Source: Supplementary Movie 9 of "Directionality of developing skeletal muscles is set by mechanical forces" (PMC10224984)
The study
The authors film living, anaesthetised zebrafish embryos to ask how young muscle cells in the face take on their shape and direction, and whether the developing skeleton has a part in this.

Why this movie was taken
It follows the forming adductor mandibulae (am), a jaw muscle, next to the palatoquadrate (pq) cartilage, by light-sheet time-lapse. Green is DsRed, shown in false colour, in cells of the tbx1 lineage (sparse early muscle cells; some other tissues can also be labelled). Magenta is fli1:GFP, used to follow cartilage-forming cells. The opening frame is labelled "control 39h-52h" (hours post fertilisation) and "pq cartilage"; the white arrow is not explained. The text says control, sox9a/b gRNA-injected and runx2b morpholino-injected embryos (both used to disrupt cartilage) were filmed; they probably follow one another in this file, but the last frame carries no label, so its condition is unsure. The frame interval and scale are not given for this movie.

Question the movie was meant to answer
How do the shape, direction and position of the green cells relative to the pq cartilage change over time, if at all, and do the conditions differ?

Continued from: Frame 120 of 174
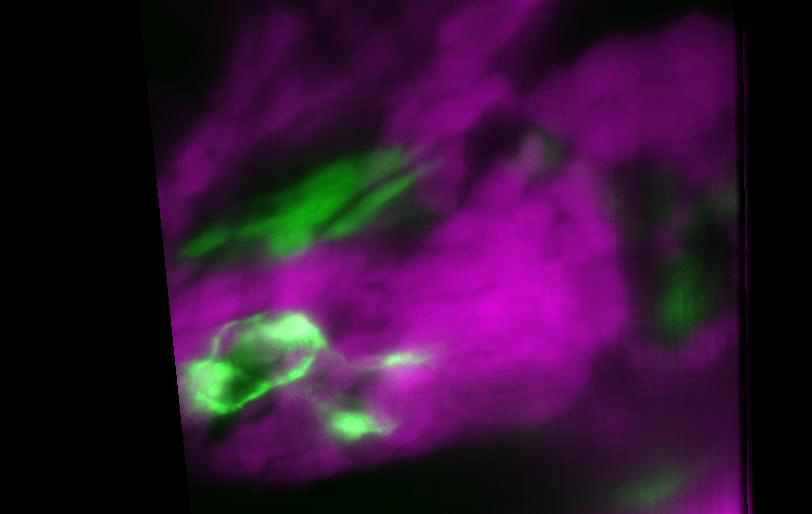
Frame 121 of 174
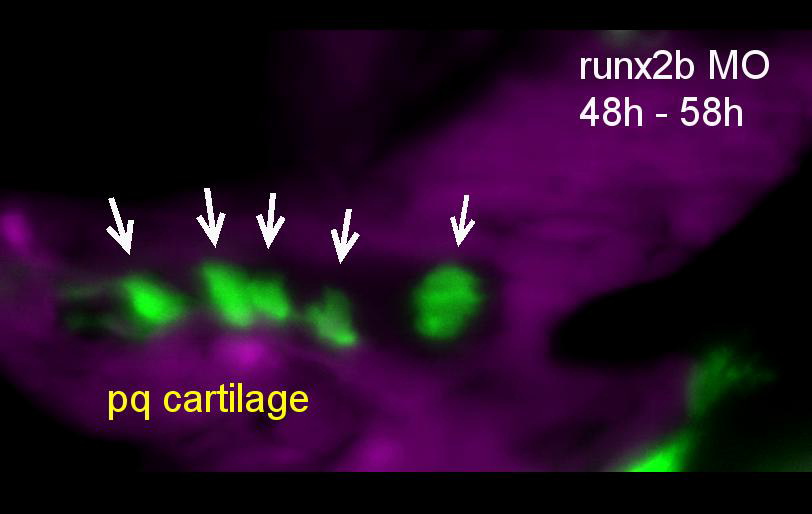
The movie now turns to another embryo, injected with runx2b morpholino and filmed from 48 to 58 h, so the sox9 gRNA bundle has not broken up. In zebrafish, runx2b acts in crest-derived skeletal precursors and supports early cartilage formation, so its loss should affect muscle mainly through neighbouring tissue.

The DsRed-positive precursors, probably those arrowed, form a loose row beside the labelled palatoquadrate region instead of one bundle. Most are short and blocky, tilted across the row, and the one at the far end is a large, lobed round body in a fli1-poor pocket, either one rounded cell or several packed together. Only the cell at the opposite end trails faint, thin processes along the row, so some polarity exists. Weak orienting or attachment cues could explain this, as could developmental delay, sparse labelling or viewing angle.

The fli1:GFP tissue persists without chondrocyte cross-bands, but control bands may have been only emerging at this age, so cartilage loss is not yet shown.

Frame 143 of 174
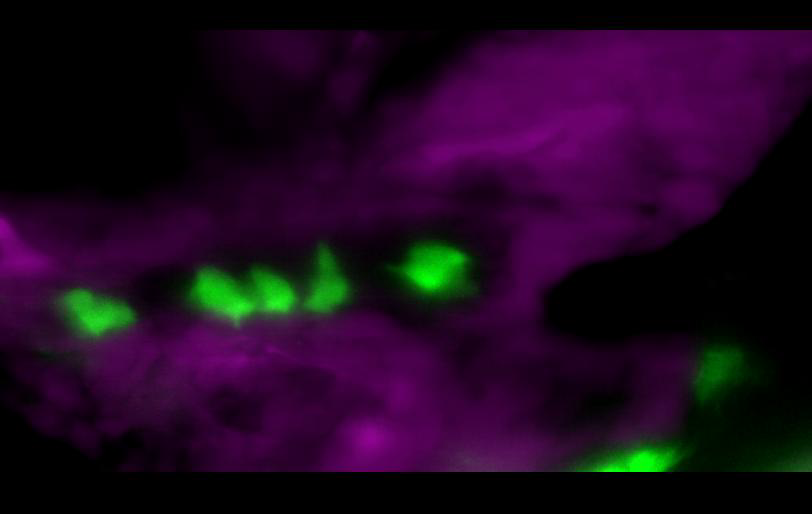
The runx2b morphant's muscle cells can polarise and elongate, but they do not hold that shape, so the row remains separate short cells rather than a bundle. The opening image probably lasts for much of this interval, so the changes are quick. The third cell stretches into a thin spindle linking its neighbours, then recoils into a short block as those contacts open. The fourth ends with a point across the row. The far-end body becomes a teardrop pointing away from the row, then compacts with a small tip toward it, and now looks more like one cell than several. Such reversals suggest active protrusion without lasting end attachment or a steady orienting cue, though plane shifts could alter outlines.

The cell at the opposite end loses its trailing processes as its body shifts toward where they lay, perhaps by migrating.

The fli1:GFP tissue beneath becomes patchier, with fli1-poor spaces but no chondrocyte cross-bands. This fits poor cartilage order, but does not prove it causes the muscle behaviour.

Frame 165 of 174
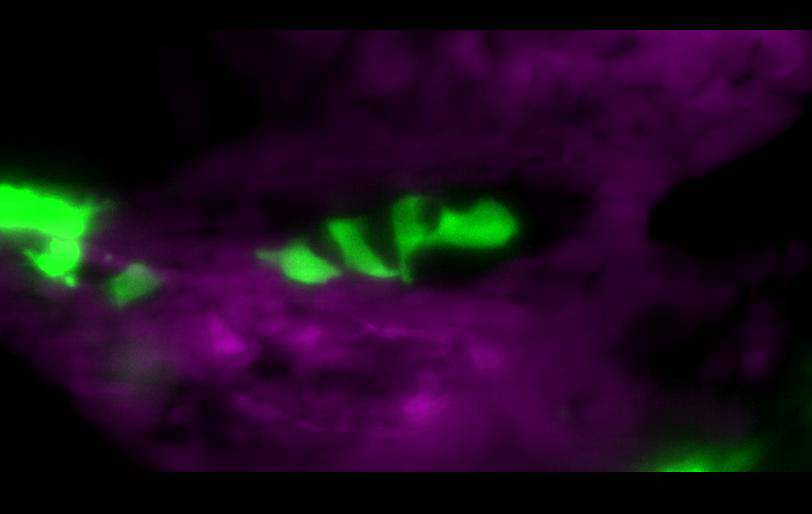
The runx2b morphant's muscle cells keep polarising, but along changing and conflicting axes, so they still do not build a parallel bundle, and the near end of the row is lost. Cells there first draw out into thin spindles along the row, which then break into separate bodies. One at the near end rounds into a two-lobed body, splits into two small beads, shrinks and is gone within about four time points, which suggests death, although division or leaving the plane cannot be excluded. Its neighbour ends as a block with a small tail. The two middle cells overlap, form a V and separate, and by the end are slender but stand obliquely or almost across the row, unlike the control cells that came to share one line. The far-end body, which now behaves as a single cell, alternates between round and tailed, then stretches along the fli1-poor gap and touches its neighbour. The machinery for elongation therefore seems intact, while a shared orienting cue or stable end attachment is probably missing; plane shifts could exaggerate these outlines.

Beneath them, the fli1:GFP tissue shows bright patches and thin curved strands, perhaps vessels, but no chondrocyte cross-bands. A very bright mass appears abruptly beyond the near end, so it probably moved into view.

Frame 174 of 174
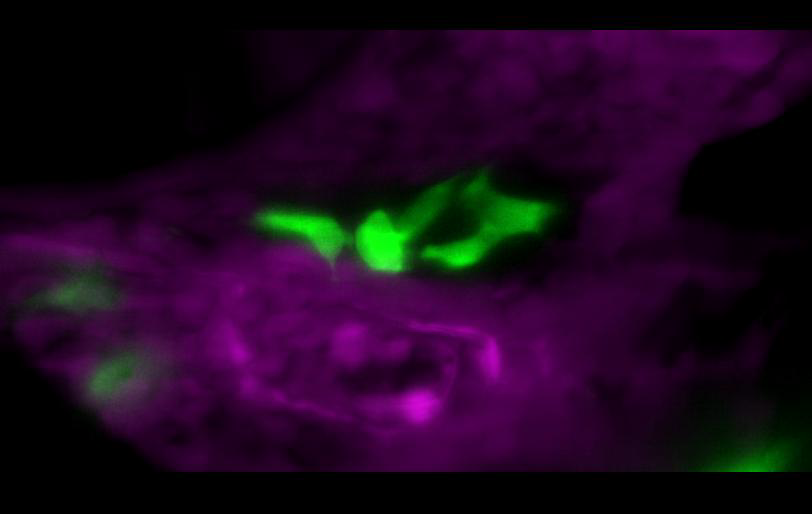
The runx2b morphant's muscle cells gather and then re-extend, ending partly elongated but still without a shared bundle axis. The near cells first bunch into a bright lump while the far-end cell stretches along the fli1-poor gap. Within about two time points the lump splits. The nearest cell then draws out into a long spindle along the row with a fine side tip, its neighbour stays round, and the far cells thin into oblique, branching processes around a dark space. The row finishes only about 15% longer than it began. Extension and contact remodelling clearly persist, so probably it is steady orientation or attachment that is weak; plane shifts may add to the outlines.

The fli1:GFP strands beneath sharpen into a partial loop around a fli1-poor space, probably vessel-lining cells, and no chondrocyte cross-bands appear. Across conditions, the control forms a tight bundle beside stacking cartilage, the sox9 gRNA embryo a looser one, and this morphant the least order. With one embryo each, that supports a skeletal contribution without proving it.

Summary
Tbx1-lineage precursors build the adductor mandibulae beside crest-derived palatoquadrate cartilage. In the control (39-52 h; about 15 min per time point if evenly spaced after the held opening), a compact, irregular cluster elongated and began packing side by side by about 42 h. It shared an approximate axis by about 44 h and was a tapered, slit-lined bundle by about 46 h. The bundle then lengthened along the fli1-poor gap, to nearly twice its 46 h length. The fli1:GFP tissue beneath it showed the first faint cross-bands at about 47-48.5 h and strongly suggested stacked chondrocytes by about 51 h. Polarised extension and neighbour adhesion probably drive the muscle changes; fusion could not be judged.

In the sox9 gRNA embryo (labelled 48-58 h), cells passed from a triangle through a C-shaped cluster to a looser but roughly aligned bundle by the end. In the runx2b morphant (48-58 h), cells repeatedly extended, shortened and changed direction, at least one at the near end of the row disappeared, and the rest ended partly elongated without a common axis. Neither treated embryo showed chondrocyte cross-bands.

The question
The movie answers partly. Control cells changed from irregular (frame 1) to parallel (frames 34-42), then to a long bundle running alongside banded cartilage (frame 64). They stayed beside the palatoquadrate; much of their displacement was shared with surrounding tissue. The conditions differ: sox9 gRNA cells aligned late and loosely (frames 90-120), whereas runx2b morphant cells remained disordered (frames 143-174). This supports a skeletal contribution to orientation and stable shape more than to the ability to elongate. One embryo per condition, different time windows, sparse labelling, plane shifts and possible developmental delay or off-target effects prevent a causal conclusion.

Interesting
1. Control muscle aligned before chondrocyte bands were visible (alignment by frame 34, first faint bands in frames 47-53). Early crest cells, or tension in the tissue, may orient muscle before cartilage stacks. I am fairly sure of the visible order, but not of the cue. Timed ablation of crest cells before or after stacking, with a col2a1 reporter, would test it.

2. One control cell separated from the bundle, stretched, then became a blebbed knot with fragments and faded (frames 47-53). A second lower cell became a ring-like sphere and vanished (frames 58-61), and a runx2b morphant cell broke into shrinking beads (frames 160-164). Losing attachment may trigger death and clearance, with or without normal cartilage. My confidence is moderate for death in the first cell, lower in the others, and low for the cause. Laser-cutting single cell tips while imaging a caspase or annexin V reporter and macrophages would test it.

3. Runx2b morphant cells extended and then shortened repeatedly (frames 135-174), so polarisation may be intrinsic while its stabilisation needs attachment. My confidence is moderate, because plane shifts also alter outlines. Tracking membrane-labelled cells in 3D with a tendon marker, in runx2b mutants and with crest-specific rescue, would test it.

